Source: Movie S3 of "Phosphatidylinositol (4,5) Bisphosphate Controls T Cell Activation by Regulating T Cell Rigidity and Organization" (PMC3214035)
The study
The authors ask how the membrane lipid PIP2, and the PIP5K enzymes that make it, act when primary mouse T cells are activated by antigen-presenting cells (APCs). They film GFP-tagged PIP5K isoforms in live cell pairs.

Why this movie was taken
It is a representative example for one isoform, PIP5K γ90. In vitro primed 5C.C7 TCR transgenic T cells, retrovirally transduced with PIP5K γ90-GFP, meet CH27 B cell lymphoma APCs with 10 µM MCC agonist peptide at 37°C. Time-lapse epifluorescence, one time point every 20 s, played at 2 frames per second; 24 frames, so just under 8 min if none are missing. The paper describes a DIC image on top and, below it, a top-down maximum projection of GFP fluorescence in rainbow false colour (blue low, red high). The sample frames supplied look like greyscale DIC only, so the GFP panel may be absent. No labels, clock or scale bar are visible, and the two cell types are not marked.

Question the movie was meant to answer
Where in the T cell is PIP5K γ90-GFP found over time as the T cell interacts with an APC, and how does the T cell's shape behave?

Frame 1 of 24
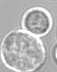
Two immune cells are touching: a smaller, round cell, probably the 5C.C7 T cell, and a larger, granular one, probably the CH27 B cell presenting MCC peptide. I assign them by size and texture, since neither is marked. In such couples, T cell receptors recognise peptide on the APC's MHC class II, and the T cell normally responds within a minute or two by polymerising actin and spreading its membrane over the APC to form an immunological synapse.

PIP2 in the inner leaflet supports this in several ways. PLCγ cleaves it into IP3, which raises calcium, and DAG; PI3K converts it to PIP3; and it helps tether the cortical actin to the membrane. PIP5Ks replenish PIP2 by phosphorylating PI4P, so where the γ90 isoform sits may determine where PIP2 is renewed: at the synapse, or at the opposite pole. In other T cells γ90 is enriched in the uropod, the rear protrusion of a crawling cell (PMC3757496).

At this moment the T cell is nearly spherical, its border against the APC is only slightly flattened, and it has no uropod. That is unusual for a couple just forming, because 5C.C7 cells generally arrive elongated and lose the uropod mostly within the first minute of coupling (PMC4523204). So this cell either met the APC before filming or reached it without being polarised. Only transmitted-light contrast is visible here, so the frame reports shape and contact, not the enzyme's location or whether signalling has begun.

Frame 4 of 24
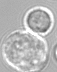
Over about a minute the two cells stay attached, but the T cell does not spread over the APC. Its body remains almost spherical, the contact stays narrow, and no uropod appears. The larger cell is the more changeable partner: its granular contents rearrange and its outline shifts from round to more angular, with a straighter edge beneath the T cell. Its own cortical actin and myosin probably drive this, although a small focus shift could add to the change in texture.

Adhesion, probably LFA-1 binding ICAM-1, could hold such a couple together without full T cell polarisation. A strongly triggered T cell would usually flatten against its partner on this timescale, so either triggering has not yet started the actin response, or PIP5K γ90-GFP expression is altering cortical stiffness. The second is a guess, since PIP2 promotes ERM-mediated membrane–cortex linkage, and this single couple cannot separate the two.

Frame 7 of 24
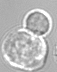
The T cell has now begun to build an interface with the APC. Over this minute its near side changes from a curve touching at a narrow patch to a flattened face. Flattening starts within about 20 s, and by the end the straight face spans about three-fifths of the cell's width, with a small corner of T cell at one margin and the APC surface dipping beneath it. The stalled spreading I described earlier was therefore a delay, not a failure.

TCR-triggered actin polymerisation, pushing the membrane outward while LFA-1 holds it to ICAM-1, probably drives this. PIP2 could support it by promoting WASP and talin activity. The APC's deformable cortex, still changing shape, may contribute by yielding to the T cell or moulding around it.

The rest of the T cell stays round with no uropod, so the response is confined to the contact. Dark structures near the interface were already there, so they do not show new organelle recruitment.

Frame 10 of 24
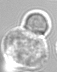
The T cell is turning its flattened face into a wide synapse. Over this minute its body goes from a sphere with one flat side to a dome, with its base about four-fifths as wide as the cell. The largest gain comes after the first 20 s, when the far corner flares onto the APC.

Spreading at the margins fits peripheral actin polymerisation with LFA-1 adhesion at the edge. The bright seam between the cells breaks up, but this contrast changes with focus and tilt, so it does not show how close the membranes are.

The opposite pole stays smoothly rounded without a uropod. This needs no special explanation: 5C.C7 T cells on these APCs normally keep a uropod only for about the first minute of coupling (PMC4523204). PIP2 made by γ90 could support either the spreading or the rear cortex; without the GFP signal, neither can be assigned.

The APC loses its angular corner and rounds up, probably through its own cortical tension. A bright, out-of-focus object now overlaps its far side and hides the outline there.

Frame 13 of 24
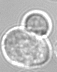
The T cell finishes flattening and then holds its synapse. Its dome becomes slightly squatter over the first 40 s, its height falling from almost nine-tenths to just over four-fifths of its width, and then stops changing much. It neither detaches nor crawls over its partner. Continued TCR signalling could sustain this through actin turnover and LFA-1 adhesion. PIP2 can support talin and membrane–cortex links, but γ90's part may not be simple, since T cells lacking it adhere more strongly through integrins after TCR signalling (PMC3757496). None of this is read out here.

The opposite pole remains round, without a uropod. That is the usual form of an established couple: in the companion movies, T cells that arrive elongated also round up within about two minutes. Roundness now therefore does not point to an unusually stiff cortex.

The APC changes more: it broadens, mostly over the last 40 s, and bulges out beyond one margin of the synapse. Its own cortical remodelling probably drives this, though a focus shift also sharpens its outline.

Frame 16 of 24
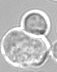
The T cell keeps its synapse while its APC appears to gain a second neighbour. Over this minute the T cell remains a dome seated in a shallow dip in the APC, with no steady gain or loss of contact width and no uropod. Holding this shape suggests that adhesion and cortical tension are roughly balanced. The dark material near one margin of the interface also persists, but it cannot be identified without a label.

A third cell moves in from the side and meets the APC's flank over the last 20–40 s. The APC changes there from a smooth curve to a blunt point, with a straighter edge beyond it. Because its flank does not advance, the neighbour probably did most of the approaching. Adhesive pull or simple pressing could shape the point, along with the APC's own cortical contraction. The neighbour could be another T cell, but too little of it is visible to tell, and overlap in depth could mimic contact.

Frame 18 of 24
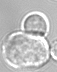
The T cell keeps its synapse while the APC surface beneath it changes slope. Over 40 s its near face goes from a tilted, slightly bulging base to an almost straight one and turns by roughly 10°, and its sides run down to meet the APC at both margins. The dome itself becomes no squatter. Beside the contact, the APC's shoulder drops by about a fifth of the T cell's diameter, so the partner's reshaping, rather than further T cell spreading, probably accounts for most of the change. Adhesion through LFA-1 could keep the T cell seated as its support moves. The dark band above the synapse now spans most of its width. Focus shifts in this interval, so that is weak evidence for organelles gathering there.

The APC relaxes the blunt point facing its neighbour into a broad, upright flank, mostly in the last 20 s. The two outlines now lie side by side without an obvious shared interface, which weakens my suggestion of adhesive pull and fits pressing or cortical rounding better.

The T cell's rear stays round.

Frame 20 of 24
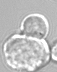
The T cell is remodelling one margin of its synapse while the rest stays seated on the APC. Within 20 s, its side at the margin away from the neighbouring cell stops running cleanly down to the APC, and a dark wedge then widens there, continuous with the T cell's dark base. It makes the apparent base wider, from about three-quarters to nearly nine-tenths of the body width, so a thin foot of T cell pushed out over the APC by actin polymerisation fits at least as well as an edge lifted by lost LFA-1 adhesion. The T cell's halo thins and a dark fringe borders the APC outline, so focus could produce much of it.

The T cell's base slopes a little more again, following the APC's surface. The dark band above the synapse breaks into small patches as focus changes, further weakening the case for organelle gathering.

The APC becomes more angular, probably through cortical contraction or focus. It briefly abuts its neighbour, then a dark gap separates them, which argues against firm adhesion. The T cell's rear remains round, without a uropod.

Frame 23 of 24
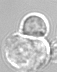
The T cell's remodelled synapse margin returns to a compact shape, so that change was either a reversible foot or lifted edge, or a focus effect, and not the start of detachment. The dark wedge narrows within 20 s, persists as a thin slit at 40 s, and is gone by 60 s, when the T cell's side again meets the APC and its base is nearly straight. The apparent base narrows again to a little over three-quarters of the body width. Withdrawal of a thin lamella by actin turnover, or resealing through LFA-1 adhesion, would each look like this, but the halo thickens as the slit closes, so focus may account for part of it.

A thin lip projects along the APC just beyond this margin in the last 40 s. It could be a T cell lamella or a fold of APC membrane. The dark band above the synapse returns with the thicker halo, as before, suggesting persistent material seen at a different focus rather than new recruitment.

The APC loses its angular corners and rounds up, while its neighbour touches its lower flank only briefly. The T cell's rear remains round, with no uropod, more than seven minutes into filming.

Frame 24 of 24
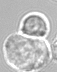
The T cell ends the movie still holding its synapse, without a uropod. In the last 20 s its rear stays a smooth dome, while its lower corner on the side away from the neighbour flares slightly onto the APC. Local actin-driven spreading with LFA-1 adhesion could widen this foot, but one interval cannot exclude focus. The thin lip beyond that margin is gone and the APC's surface now curves up to the contact, so an APC fold or focus effect fits better than a stable T cell lamella.

The APC's flank facing its neighbour straightens and slants outward to a blunt angle, probably through cortical contraction or pressing; no firm shared interface forms.

Overall, this T cell spread late and then kept a broad contact. Its final dome resembles established couples in the companion movies, where T cells arrive elongated and then round up. What is unusual is the start: it was already round at contact and showed no elongated phase. An earlier meeting could explain that, as could γ90-GFP acting on the rear, which is a guess: T cells lacking γ90 form longer uropods (PMC3757496). One couple without a GFP signal cannot separate these or locate the enzyme.

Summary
A T cell recognises peptide–MHC on its APC, and normally remodels actin and engages LFA-1 to spread into a synapse. PIP5Ks renew the PIP2 that feeds PLCγ and PI3K signalling and helps link cortex to membrane. The smaller cell, taken to be the T cell, is already touching the larger, presumed APC at 0 s, so contact age is unknown. It stays nearly spherical for about a minute, begins flattening at roughly 80 s, and has a straight face across about three-fifths of its width by 120 s. By 160–180 s it is a dome with a base about four-fifths as wide as its body, and it largely holds that shape to 460 s. One margin changes at 360–380 s, by spreading a thin foot or by lifting, and is compact again by 440 s, although focus contributes. The T cell's rear stays round, without a uropod. The APC changes shape repeatedly, and a third cell reaches its flank by 300 s without forming a firm interface. Actin, adhesion and PIP2 activity are inferred, not seen.

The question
The movie answers this only partly. It cannot locate PIP5K γ90-GFP in any frame, because the fluorescence panel is absent and dark structures in the transmitted-light image cannot stand in for it. In other T cells γ90 is enriched in the uropod (PMC3757496), but that is not shown here.

It does show shape. The T cell is nearly round in frames 1–4, flattened at the contact in frame 7, a wide-based dome by frame 10, and still so in frames 16 and 24. No frame shows a uropod or marked elongation. The late round shape is ordinary: 5C.C7 cells on these APCs normally lose the uropod within about the first minute of coupling (PMC4523204), and companion movies, including an actin-GFP couple without added PIP5K, end with rounded T cells. The distinctive feature is the start, because companion T cells reach the APC elongated, with a lamella or uropod, whereas this one is already round and then spreads late. An earlier contact or an effect of γ90 could explain this; one couple cannot decide.

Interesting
1. A dark patch lies at the same margin of the T cell's contact side throughout the movie, present before spreading and fading when focus changes in frame 20. It stays at the edge rather than moving to the middle of the synapse, where a reoriented centrosome would be expected. I am confident it recurs, but not of its identity; the APC often has a dark edge on the same side, so shading may contribute. Labelling the centrosome and lysosomes and filming from first touch would test this.

2. The APC becomes angular, rounds and yields at the contact, and its shoulder drops by about a fifth of the T cell's diameter between frames 16 and 18 while the T cell stays seated. Its compliance could help set synapse shape. I am moderately sure of the shape changes, but the mechanism is a guess. Selectively treating APCs with myosin or actin inhibitors, washed out before coupling, and imaging their membrane in 3D would test this.

3. One synapse margin changes and recovers within about a minute while the rest stays seated. The apparent base widens from about three-quarters to nearly nine-tenths of the body width, so a brief foot of T cell is at least as likely as a lifted edge. My confidence is low because the halo changes at the same time. Confocal stacks of F-actin, LFA-1 and membrane, with calcium imaging, would separate remodelling from focus and show whether signalling changes.

